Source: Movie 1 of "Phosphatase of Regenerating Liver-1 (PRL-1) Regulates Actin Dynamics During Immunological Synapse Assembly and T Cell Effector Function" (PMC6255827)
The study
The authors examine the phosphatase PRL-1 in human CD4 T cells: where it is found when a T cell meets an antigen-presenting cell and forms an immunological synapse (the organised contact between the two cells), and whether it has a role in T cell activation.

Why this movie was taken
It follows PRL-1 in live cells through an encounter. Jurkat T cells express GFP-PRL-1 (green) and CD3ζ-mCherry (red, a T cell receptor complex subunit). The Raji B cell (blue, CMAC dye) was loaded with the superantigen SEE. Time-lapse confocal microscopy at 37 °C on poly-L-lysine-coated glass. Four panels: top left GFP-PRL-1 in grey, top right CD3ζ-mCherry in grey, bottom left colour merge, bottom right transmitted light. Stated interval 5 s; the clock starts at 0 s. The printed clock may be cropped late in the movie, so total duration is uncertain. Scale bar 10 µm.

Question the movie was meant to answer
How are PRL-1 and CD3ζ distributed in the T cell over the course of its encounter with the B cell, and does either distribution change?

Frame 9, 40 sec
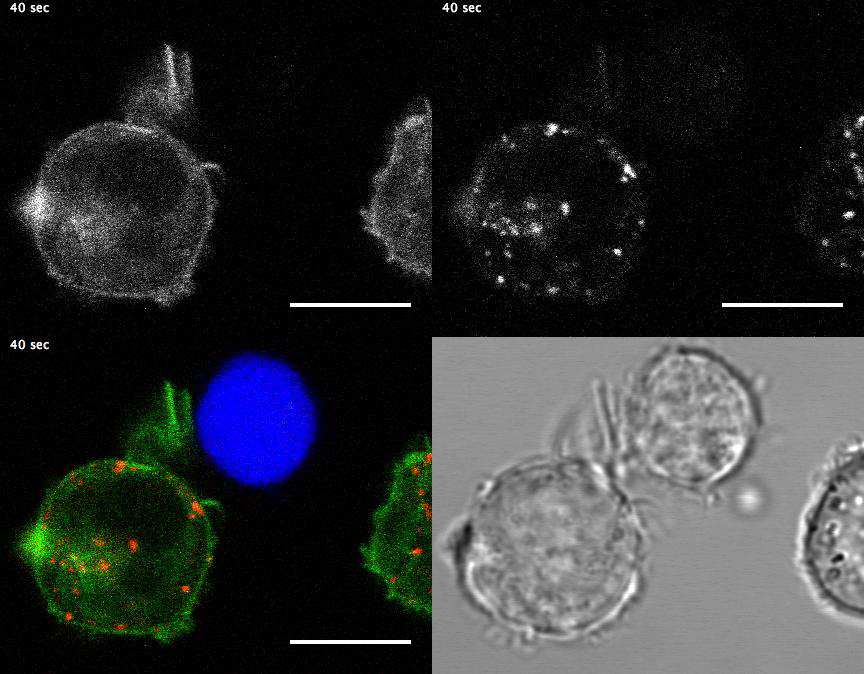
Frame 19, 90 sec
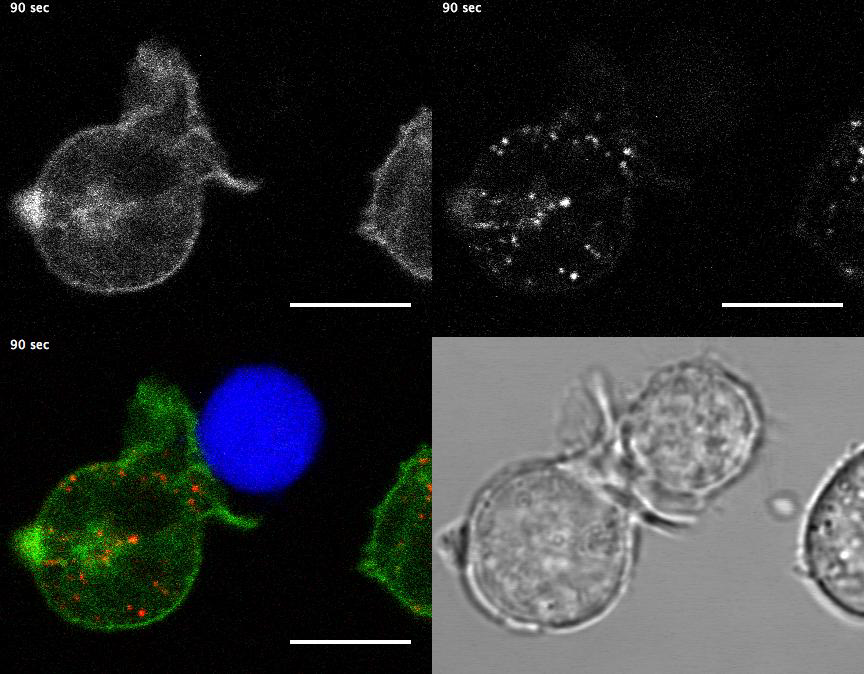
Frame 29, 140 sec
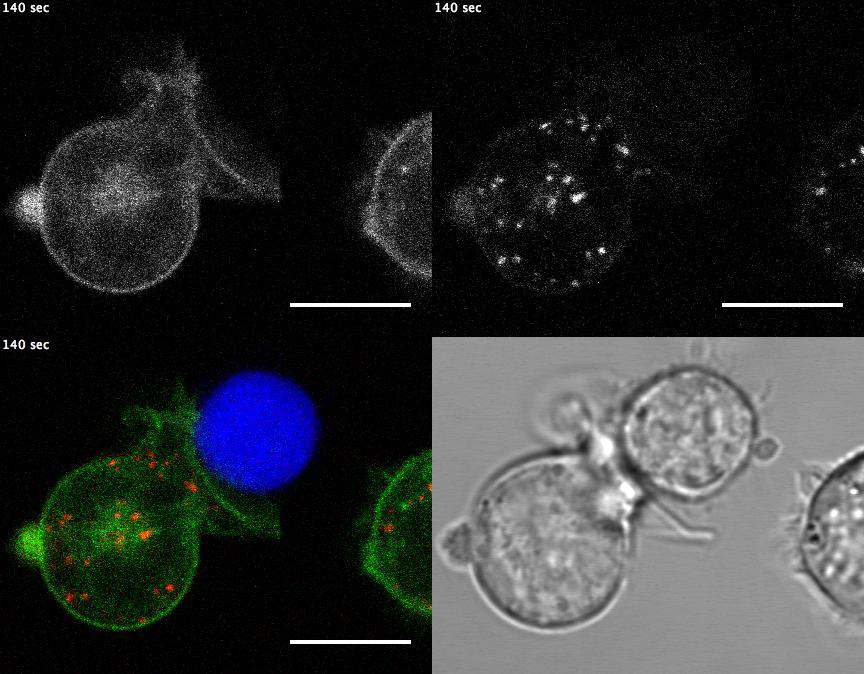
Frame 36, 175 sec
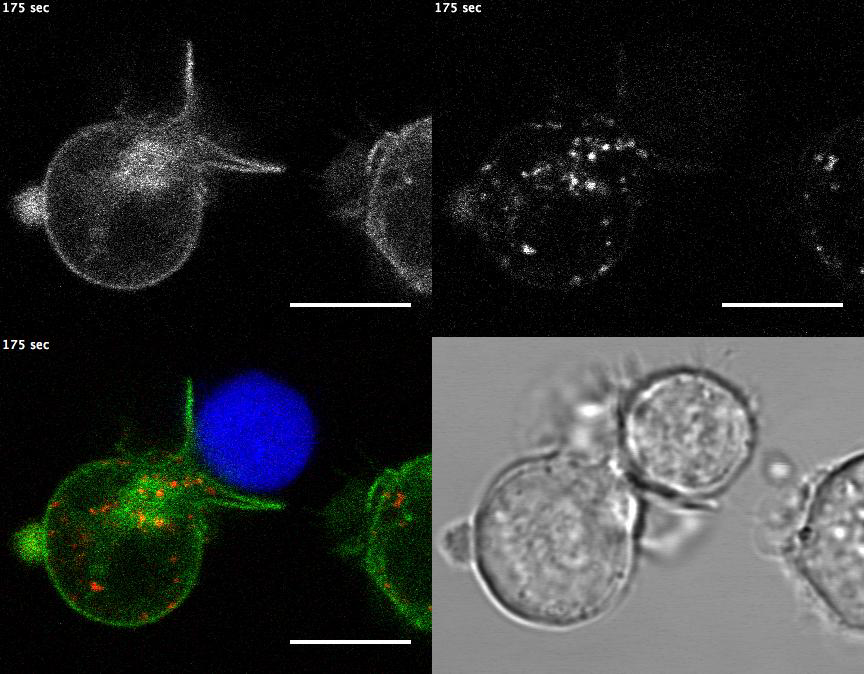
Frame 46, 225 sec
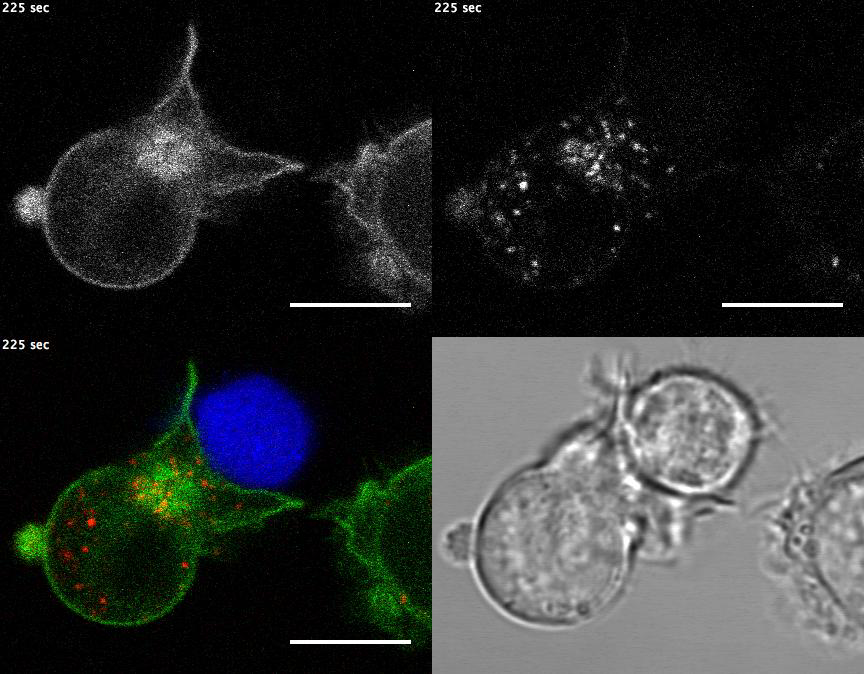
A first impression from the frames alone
Pool polarises in slow-fast-slow phases, starting when contact is only ruffles, and pauses short of the membrane. Frames: the pool creeps about 1 µm from 40 to 90 s, while only thin membrane reaches the B cell, then moves at up to 5-6 µm/min (140-175 s), then slows and creeps about 1 µm between 225 and 285 s. The broad contact forms only by about 225 s, after most of the travel. Established: centrosome movement at T cell synapses is dynein-linked and has been described as having a faster then a slower docking phase. Inference: engagement through a few sheets could suffice to launch polarisation, with broad spreading following the pool rather than preceding it. Whether the early creep begins before touch or just after it is unresolved in one plane.

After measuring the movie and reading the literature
Protein store crosses T cell in uneven steps
In one filmed T cell, an internal store of the protein PRL-1 moved about 10 µm towards the B cell within about four minutes of first touch, slowly, then fast, then slowly, but the fastest stretch came after the cells already lay side by side, and one imaging plane cannot say how much of the speed change is real.

The deciding tests cannot be run: there is no 3D track, centrosome marker, motor block or control without superantigen, and only one T cell (1 of 1) can be followed from touch to arrival. What follows describes that cell.

When a T cell meets a target, its centrosome and the recycling vesicles around it swing to the contact. Here GFP-PRL-1 marks that vesicle cloud, and the first reader saw it travel slowly, fast, then slowly, starting before broad contact.

The uneven travel is real in the image plane. Three trackers agree: no advance to 40 s, 1.3-2.3 µm/min until 90 s, 3.0-3.9 until 140 s, about 6 until 175 s, 2 until 225 s, 1 until 285 s, then a plateau. A cell-fixed frame gives the same pattern from 45 s. The rise is a ramp, not a creep followed by a sprint. Onset is 40-58 s by broken-stick fits and up to 75 s by a strict threshold, after first visible touch at 25-30 s.

The contact history is where the reading fails. T-cell membrane within about 1 µm of the B cell spans 7 µm at 90 s and 11 µm at 150 s, and transmitted light shows apposed surfaces by 100-130 s. Only the broad neck waits until 200-225 s. The pool may start with limited contact, but its fastest phase follows considerable apposition.

How much of the speed change is motor behaviour is open. The pool passes within 1.3 µm of the cell centre, where the nucleus lies, so it probably goes over or under it. A steady arc in projection looks slow, fast, slow; it fits to 0.25 µm but misses the fast step. During that step the pool brightens 45%, and the CD3ζ peak, which advances over the same minutes, does not show the step. I keep the order and timing, not the exact speeds.

The pause short of the membrane is weak: the centroid stops 3.5 µm from the B cell, but the cloud is several µm wide, and after a cut it lies at 2.0 µm.

The second T cell is cropped, Video 2 begins too late and Video 7 cannot see the pool's launch. The paper shows this cell's pool polarising after transient membrane accumulation, but I found no plot of its position or speed. CTL studies report contact by projections, early centrosome start, speeds to 5 µm/min and arrival near six minutes. Micron-sized TCR stimulation suffices to turn the centrosome. This is one more example of known behaviour.

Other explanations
1. Projection of a steadier 3D arc over or under the nucleus (about 40% as an important contributor, 10% as the whole). For: pool passes within 1.3 µm of the cell centre in projection; dark nuclear area changes side at 100-120 s; constant arc fits to 0.25 µm rms with 4 parameters. Against: four-knot fit leaves 0.12 µm, arc misses the fast 153-184 s step; cell-frame residual 0.5 µm at 160 s. Errors are autocorrelated.
2. Focus or depth change, or compaction, shifting the centroid (about 35% contribution to the fastest step). For: pool brightens 45%, B-cell radius shrinks, CD3ζ lacks the step. Against: T-cell radius nearly unchanged, bleb not brighter, sustained 10 µm travel.
3. Whole-cell drift or rotation (below 5%). Against: bleb stays at x 31-35, y 202-206 px from 50 to 400 s. The nucleus does shift.
4. True fast polarisation then slower docking (about 45% for the late slowing). For: about 6, then 2, then 1 µm/min. Against: slowing is also expected from projection and from arrival at the membrane; no dynein test.
5. Slow start from release from the nucleus (about 15%). Nuclear shadow moves; untested.

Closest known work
Nearest, opened: PMC4448150, 4D imaging of CTLs: first contact by actin-rich projections, centrosome starts within 1 min, mean 2.5 and up to 5 µm/min with varying speed, arrives at about 6 min, TCR vesicles delivered as it docks. Same order and similar speeds; differs in CTL, centrosome marker, 3D.
PMC8302442 (opened): CTL centrosome starts at mean 94 s, median 70 s; calcium precedes docking; speed independent of signal strength.
PMC3459186 (opened): review; TCR stimulation of a micron-sized region drives MTOC reorientation, so broad contact is not needed.
PMC3760611 (Yi 2013; tried, not openable): title, seen in a reference list, says repositioning is biphasic; numbers not checked.
PMC8790036 (opened): Jurkat recycling endosome and MTOC polarisation; passages read give no speed phases.
Source PMC6255827 opened.
Left as new: only the slow-to-fast start in one Jurkat-Raji cell, seen in one plane.

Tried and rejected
First tracker captured the rear bleb; masked in a check. Cell-fixed frame before 45 s rejected, ruffles upset the circle fit. Nuclear-minimum tracker jumps; used qualitatively. Body-backed contact measure dipped oddly at 165-180 s; not relied on. Second T cell: its CD3ζ pool appears at the frame edge from about 335 s while its visible gap to the B cell is still about 2 µm, closing by 410-425 s; this could look like polarising before touch, but the cell is cropped and moving into view, and the gap measure also catches the first cell's spike, so it is not counted. Video 2 starts after polarisation. Video 7: the contact spreads within about 2 min, with no visible launch of an internal pool; TIRF cannot test order. Searches gave no open full text of the two-phase paper.

